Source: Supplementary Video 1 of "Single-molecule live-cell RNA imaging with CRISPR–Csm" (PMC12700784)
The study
The authors label unmodified endogenous mRNAs in living cells with a catalytically inactive, GFP-tagged, RNA-targeting CRISPR–Csm complex. Many guide RNAs tile one transcript, so that a single mRNA can appear as a spot, and the authors follow how individual mRNAs behave.

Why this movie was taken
To compare NOTCH2 mRNA with and without a translation inhibitor. NOTCH2 encodes a cell-surface receptor. Human U2OS cells express the Csm complex, without nuclear localization signals, and guides against the NOTCH2 3′ untranslated region. Greyscale is GFP: small bright spots are taken as individual NOTCH2 mRNAs; complex not bound to target gives diffuse signal. Left: untreated cell. Right: a different cell after 60 min in puromycin (275 µM in the methods), which stops translation elongation and releases mRNA from the nascent polypeptide. Wide-field microscopy, 100× objective, ten frames per second; the printed clock runs from 0.0 to 24.9 s. Scale bar 5 µm.

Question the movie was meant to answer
How do individual NOTCH2 mRNA spots move in each cell, and does their movement differ between the untreated and puromycin-treated cells?

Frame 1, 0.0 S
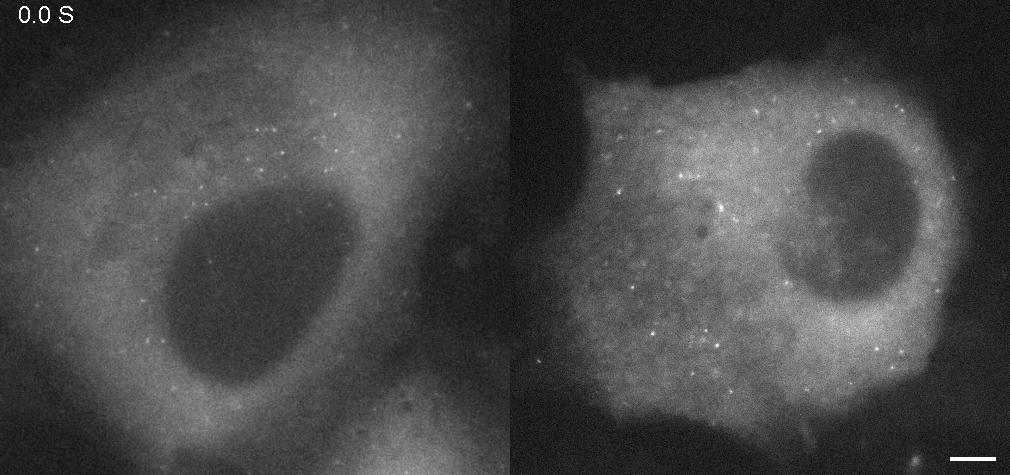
NOTCH2 mRNA encodes a secretory-pathway receptor. Normally, as its signal peptide emerges from the ribosome, the signal recognition particle brings the whole polysome to the ER, where nascent chains threaded into translocons help tether the mRNA. The Csm complex binds the 3′ untranslated region, which elongating ribosomes do not traverse, so translation should not strip the label off. Puromycin is incorporated into the growing chain and releases it, removing that tether. If nascent chains hold these mRNAs in place, untreated spots should move little and treated spots should roam more; if RNA-binding proteins or ribosomes also hold them at the ER, some should stay confined despite the drug.

Both cells hold a few dozen sparse cytoplasmic mRNA spots over diffuse unbound complex. The nuclei are dark because the complex lacks localization signals and is probably too large to enter passively. In the untreated cell, many mRNAs lie in the cytoplasm just beside the nucleus, where ER is usually dense; in the treated cell they are scattered, some near the edge. That fits release from the ER, but cell shape and focal plane differ too, and ER also extends outward. One frame shows position, not mobility, so tethering remains untested.

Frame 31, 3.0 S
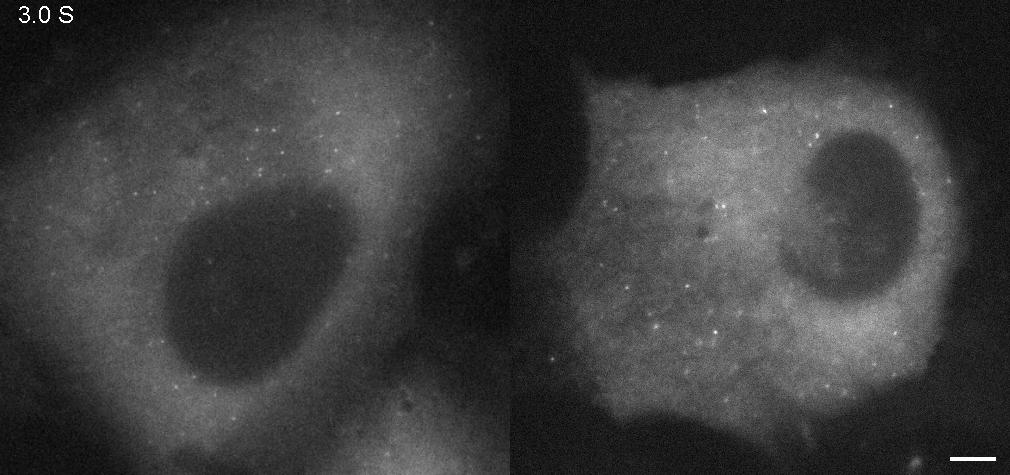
In the untreated cell, NOTCH2 mRNAs fall into two populations. Beside the nucleus, most are held in place: a recognisable constellation, including a close pair above the nucleus and another pair to one side of it, keeps its spacing for 3 s, with shifts of no more than a few tenths of a micrometre. Toward the cell margins, many fainter mRNAs instead wander by roughly a micrometre or more. In other work on U-2 OS cells, translating secretory mRNAs were nearly immobile and non-translating ones mobile [PMC12727531], so these wanderers are perhaps not being translated.

In the puromycin-treated cell, mobility is widespread, close to the nucleus as well as at the margins. mRNAs typically shift by 0.3 to 0.4 µm in half a second, compared with about 0.1 µm in the untreated cell, and one near the concave edge smears into a short streak, meaning it moved during the exposure. The movements have no shared direction, and the cell outline stays put, which argues for diffusion of freed mRNPs rather than flow or drift. Vanished spots probably left the focal plane.

Release is not uniform: a bright cluster beside the dark vacuole-like bodies stays within about a micrometre, so some mRNAs may keep other attachments. The contrast beside the nucleus supports nascent-chain tethering, probably at the ER, though no ER marker shows it.

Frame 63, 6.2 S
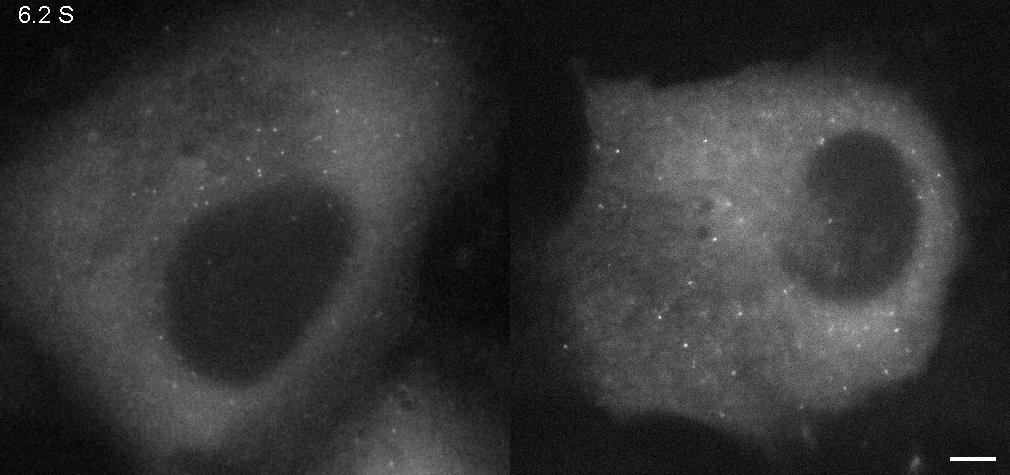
Perinuclear NOTCH2 mRNAs in the untreated cell remain anchored, now for about 6 s. The pairs and their neighbours keep nearly the same positions, as expected if many nascent chains, plus any other contacts, hold each polysome to a membrane, probably the ER. Toward the margins of the same cell, others keep wandering.

Under puromycin, mobility is graded. Most mRNAs wander in no common direction, typically by nearly 0.4 µm each half second. One at the thin lower edge stays in focus and moves inward by nearly 2 µm in 3 s. Others linger: one well above the dark bodies has stayed within about half a micrometre since the first second, and the spot over the nucleus stays within about a micrometre. The latter probably lies in cytoplasm over or under the nucleus, since the complex is excluded from it. Residual binding or crowding could explain these.

The cluster beside the dark bodies has dimmed and loosened, but its brightest member shifts only about half a micrometre in 3 s, so some attachment there remains likely.

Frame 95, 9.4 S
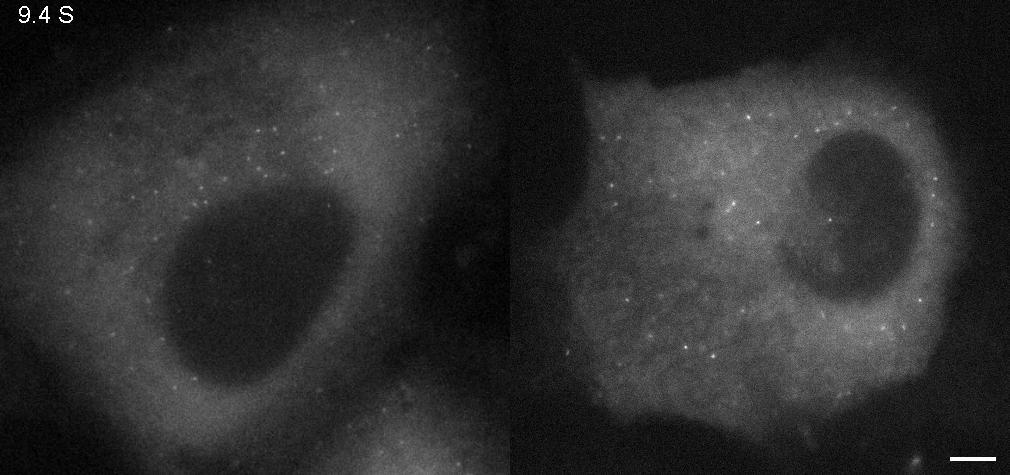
Puromycin leaves a mixed NOTCH2 mRNA population. Most treated mRNAs keep wandering, typically by nearly 0.4 µm in half a second, as expected for freed mRNPs diffusing, but a minority are clearly held. The spot over the nucleus and a bright one in the lower cytoplasm each stay within about 0.4 µm for the full 3.2 s. The latter's neighbour, in the same region, moves roughly a micrometre toward it from 7.8 to 9.4 s, so simple local crowding is a poor explanation. The held spots may be bound through RNA-binding proteins or remaining ribosomes, though label aggregates would look similar.

Beside the dark bodies, the brightest mRNA also persists nearly in place and brightens again by 8.9 s, while a nearby spot shifts about a micrometre toward the nucleus.

In the untreated cell, the perinuclear array keeps its layout, now for over 9 s. One close pair separates from about 0.5 to 1 µm, so anchoring allows local movement, perhaps with the membrane itself.

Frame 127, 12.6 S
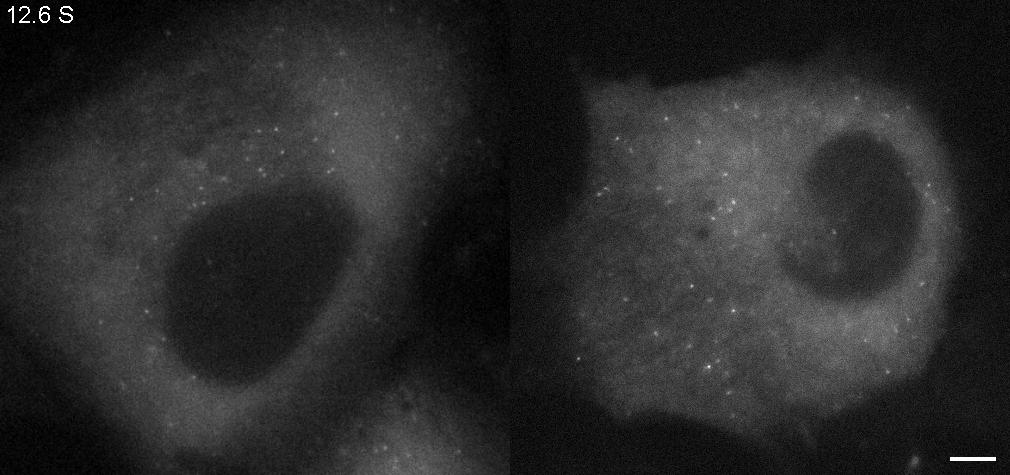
Under puromycin, the NOTCH2 mRNAs that looked held turn out to differ. The bright one beside the dark bodies stays within about 0.2 µm while its neighbours shift, vanish or reappear, so it is probably still bound to something, or is a label aggregate. The held one in the lower cytoplasm also stays within about half a micrometre, although it dims from 11.8 s, while its equally bright neighbour wanders about 1.2 µm.

By contrast, the spot over the nucleus creeps about 1.4 µm, so it is better described as slow or loosely attached. The stationary spots rule out stage drift as the cause. Transient contacts, local crowding or movement of the underlying organelle could all explain the creep. Most other treated mRNAs keep wandering, as expected of released mRNPs.

In the untreated cell, the perinuclear array keeps its layout, now for more than 12 s. Movement is the exception there but common toward the cell margins, so translation-dependent anchoring remains the likely reading for the array, although this compares only two cells.

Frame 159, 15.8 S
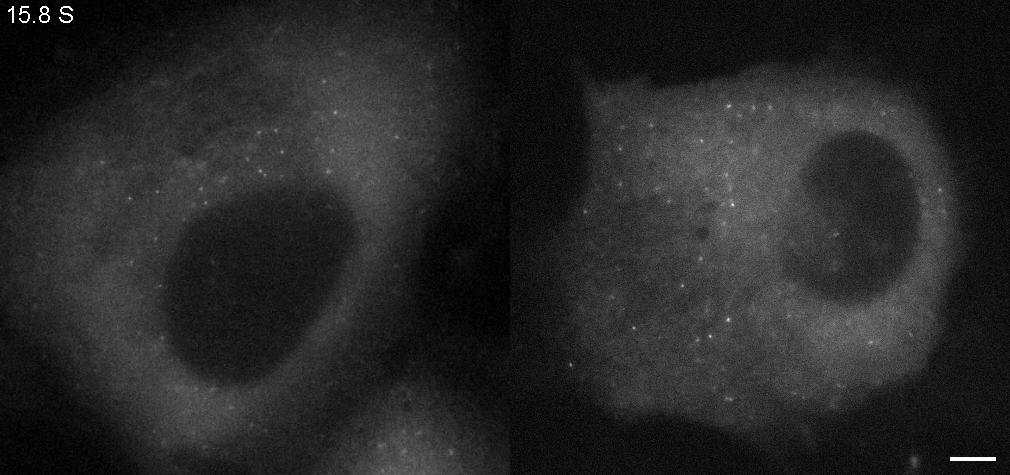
Under puromycin, a held NOTCH2 mRNA can come loose. The lower-cytoplasm one that had kept its place moves about 1.1 µm by 15.8 s. Another mRNA wanders in by roughly 3 µm to within about a micrometre of it, so bound and diffusing mRNAs share the same cytoplasm. A third there wanders about a micrometre, holds within about 0.2 µm from 14.9 to 15.3 s, then shifts roughly half a micrometre; so short a pause could be a transient contact or a chance lull in diffusion.

The spot over the nucleus now wavers within about 0.7 µm with little net progress, so its earlier creep was probably not sustained transport. The one beside the dark bodies remains within about 0.3 µm, extending its confinement past 6 s. Its brightness resembles that of some mobile spots, which makes a large label aggregate less likely but does not identify its tether.

In the untreated cell, most of the perinuclear array keeps its spacing to within about 0.2 µm, now for nearly 16 s, although a few dim mRNAs disappear or newly appear, and those near the margins still wander. Long, tight retention is common in the array and uncommon under puromycin.

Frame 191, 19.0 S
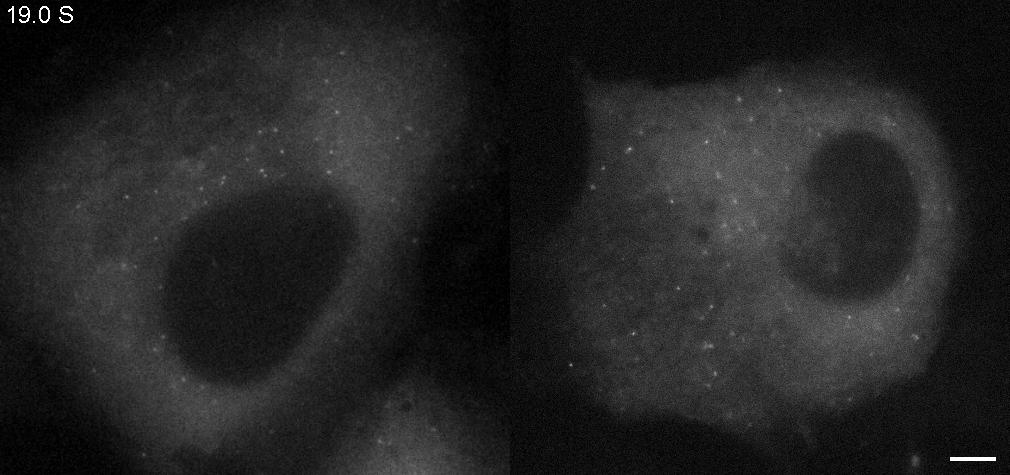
Puromycin-treated NOTCH2 mRNAs can also switch from roaming to being held. The one at the thin lower edge, alone there and followed continuously, settles at about 16 s: its movement per tenth of a second falls from about 0.2 to 0.05 µm, as still as the untreated array, and it then stays within about 0.3 µm. That is what binding to a fixed structure would look like, without translation to provide a nascent-chain tether.

Another in the upper cytoplasm creeps only about 0.6 µm. Beside the dark bodies, two spots about 2.5 µm apart each keep their place, but the upper one dims at 16.9 s as the lower one brightens, then both are faint by 18.5 s. I read this as separate mRNAs shifting in depth, though exchange of molecules at a binding site is possible. RNA-binding proteins or remaining ribosomes could hold them. In other work, some mRNAs stay on the ER after puromycin and ribosome removal [PMC3362647].

The mRNA over the nucleus moves about a micrometre, fades by 16.9 s and is gone by 17.9 s, probably out of focus, so its slow phase was temporary.

Most of the untreated perinuclear array still holds its spacing at 19 s. Translation-dependent anchoring remains the best account of the difference between these two cells, but apparently not the only restraint.

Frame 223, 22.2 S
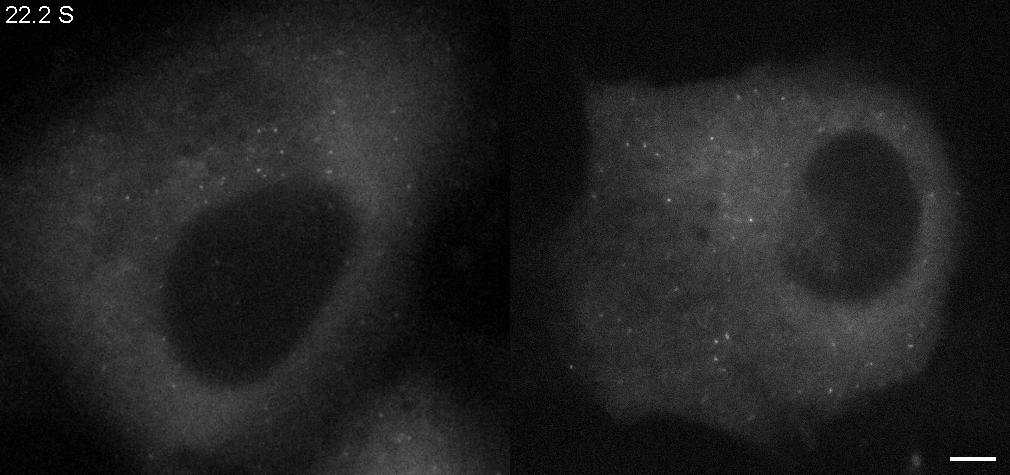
A subset of NOTCH2 mRNAs remains held under puromycin for many seconds. The one at the thin lower edge stays within about 0.3 µm, now for over 6 s. The upper-cytoplasm one creeps only about 0.6 µm and has kept to the same neighbourhood, about a micrometre across, since the movie began. Two others, one on the side of the dark bodies away from the nucleus and one below them, stay within about 0.6 µm for 3.2 s. Being so widely separated, these are unlikely to share one trapping structure; scattered contacts through RNA-binding proteins or remaining ribosomes are more plausible.

Other retention is shorter or looser. Between the dark bodies and nucleus, two bright mRNAs keep their places from 20.6 to 21.7 s; by 22.2 s one has faded and the other shifted about 0.7 µm. The lower-cytoplasm group keeps rearranging nearby.

Most of the untreated perinuclear array retains its layout at 22 s. The cells therefore differ in how many mRNAs are held and for how long, which fits loss of one tether among several.

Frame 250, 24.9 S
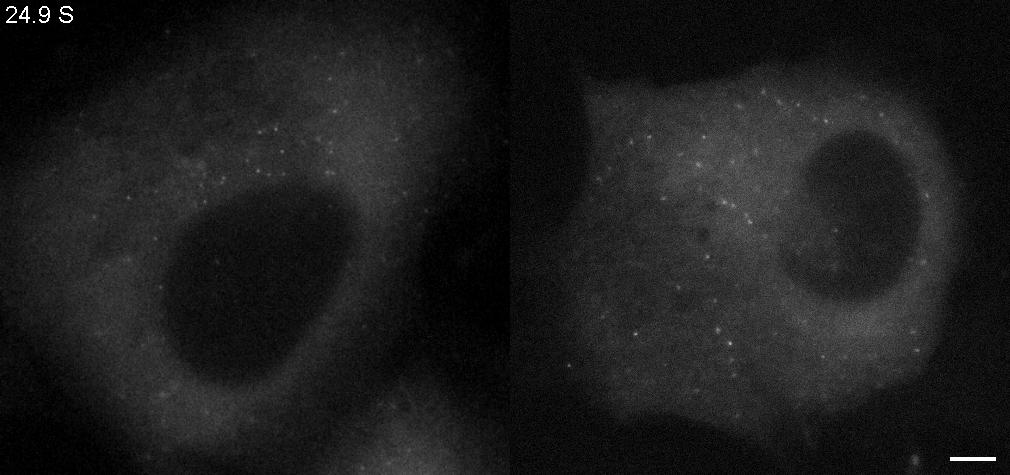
Most perinuclear NOTCH2 mRNAs in the untreated cell stay anchored to the end of the movie. The pairs still keep their spacing to within a few tenths of a micrometre, and a faint one over the nucleus also stays put. Some dim mRNAs in the array fade and return at the same place, so their disappearance is not movement. Toward the margins, others still wander.

Under puromycin, both behaviours persist. The mRNA at the thin lower edge remains within about 0.3 µm, now for roughly 9 s, and those beyond and below the dark bodies stay within about 0.7 µm, for nearly 6 s. Meanwhile two in the lower cytoplasm come within about a micrometre, probably overlap as one brighter spot at 24.0 s, and are nearly 2 µm apart by 24.9 s. That looks like a chance crossing. Near the upper edge, mRNAs still wander.

Overall, the mobile population that is confined to the margins of the untreated cell extends throughout the treated one. That fits loss of translation-dependent anchoring beside the nucleus, while RNA-binding proteins or remaining ribosomes may hold other mRNAs. Establishing this would need tracking in many cells, and an ER marker to identify the anchor.

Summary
NOTCH2 encodes a membrane receptor, so its ribosomes are normally brought to the ER, where nascent chains in translocons help tether the mRNA. Csm binds the 3′ untranslated region, so the spots should report the mRNA whether or not it is translated.

The untreated cell holds two populations. Beside the nucleus, most mRNAs kept their layout from 0.0 to 24.9 s, about 15 of them followed without a break, although one close pair loosened. Toward the margins, many mRNAs wandered throughout; about a quarter of all tracked half-second stretches in this cell were clearly mobile. In the puromycin-treated cell, mRNAs wandered everywhere, typically by 0.3 to 0.4 µm per half second without a shared direction, as expected for diffusing mRNPs. A minority were held: one beside the dark bodies, with little movement around 9–16 s; one in the upper cytoplasm, within about a micrometre all movie; and one at the thin lower edge for the last 9 s. Others, including one over the nucleus, alternated between slow and faster phases. Both cells dimmed to about half or less, probably by bleaching, so some late disappearances may not be movement.

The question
The movie largely answers this for these two cells. Typical movement in half a second was about 0.1 µm untreated and 0.35 µm treated. The difference is strongest near the nucleus: within 3 µm of it, about 80% of untreated half-second stretches were nearly still, against about 20% treated. More than 13 µm away, about 20% were nearly still untreated and 15% treated, so the two cells look similar there. This fits loss of nascent-chain tethering, and agrees with U-2 OS reporter mRNAs, most of which were confined at the ER until puromycin mobilised them [PMC12727531]. It does not prove that the ER is the anchor. Puromycin also speeds β-actin mRNA, which is not a secretory message [PMC4764586], and in the study's own MAP1B movies, from one cell each with few spots, typical movement in 0.6 s rises from about 0.1 to 0.3 µm. Losing bulky polysomes could therefore contribute, although size alone poorly explains 25 s of confinement. With two cells and no ER marker, neither the generality nor the anchor is established.

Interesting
1. The thin-edge treated mRNA roams for 16 s, with two jumps of about a micrometre, then abruptly becomes as still as the untreated array. It is the only spot there in nearly every frame, so it is probably one molecule. Translation-independent binding could explain this. Confidence is high for the switch, low for the cause. Tracking with an ER marker, using harringtonine or depletion of candidate RNA-binding proteins, would test it.

2. Mobile mRNAs in the untreated cell lie mostly toward its margins. They may be untranslated, not yet targeted, or free where ER is sparse. Confidence is high for the pattern, low for the cause. Imaging nascent chains and ER together would distinguish these.

3. A spot over the treated nucleus is gone by 17.9 s, but one is present from about 23 s and at 24.9 s lies within about 0.3 µm of its 12.6 s position. It lies near a hazy patch, so an mRNA may be confined in a nuclear groove and move in depth, or a new one may have arrived. Confidence is low. Fast three-dimensional imaging with a nuclear-envelope marker would distinguish these.

4. One untreated pair just above the nucleus varies from about 0.5 to over 1 µm apart, while the array stays put. The anchor itself, perhaps an ER tubule, may move. Confidence is moderate for the movement, low for the cause. Simultaneous ER and mRNA tracking would test whether they move together.

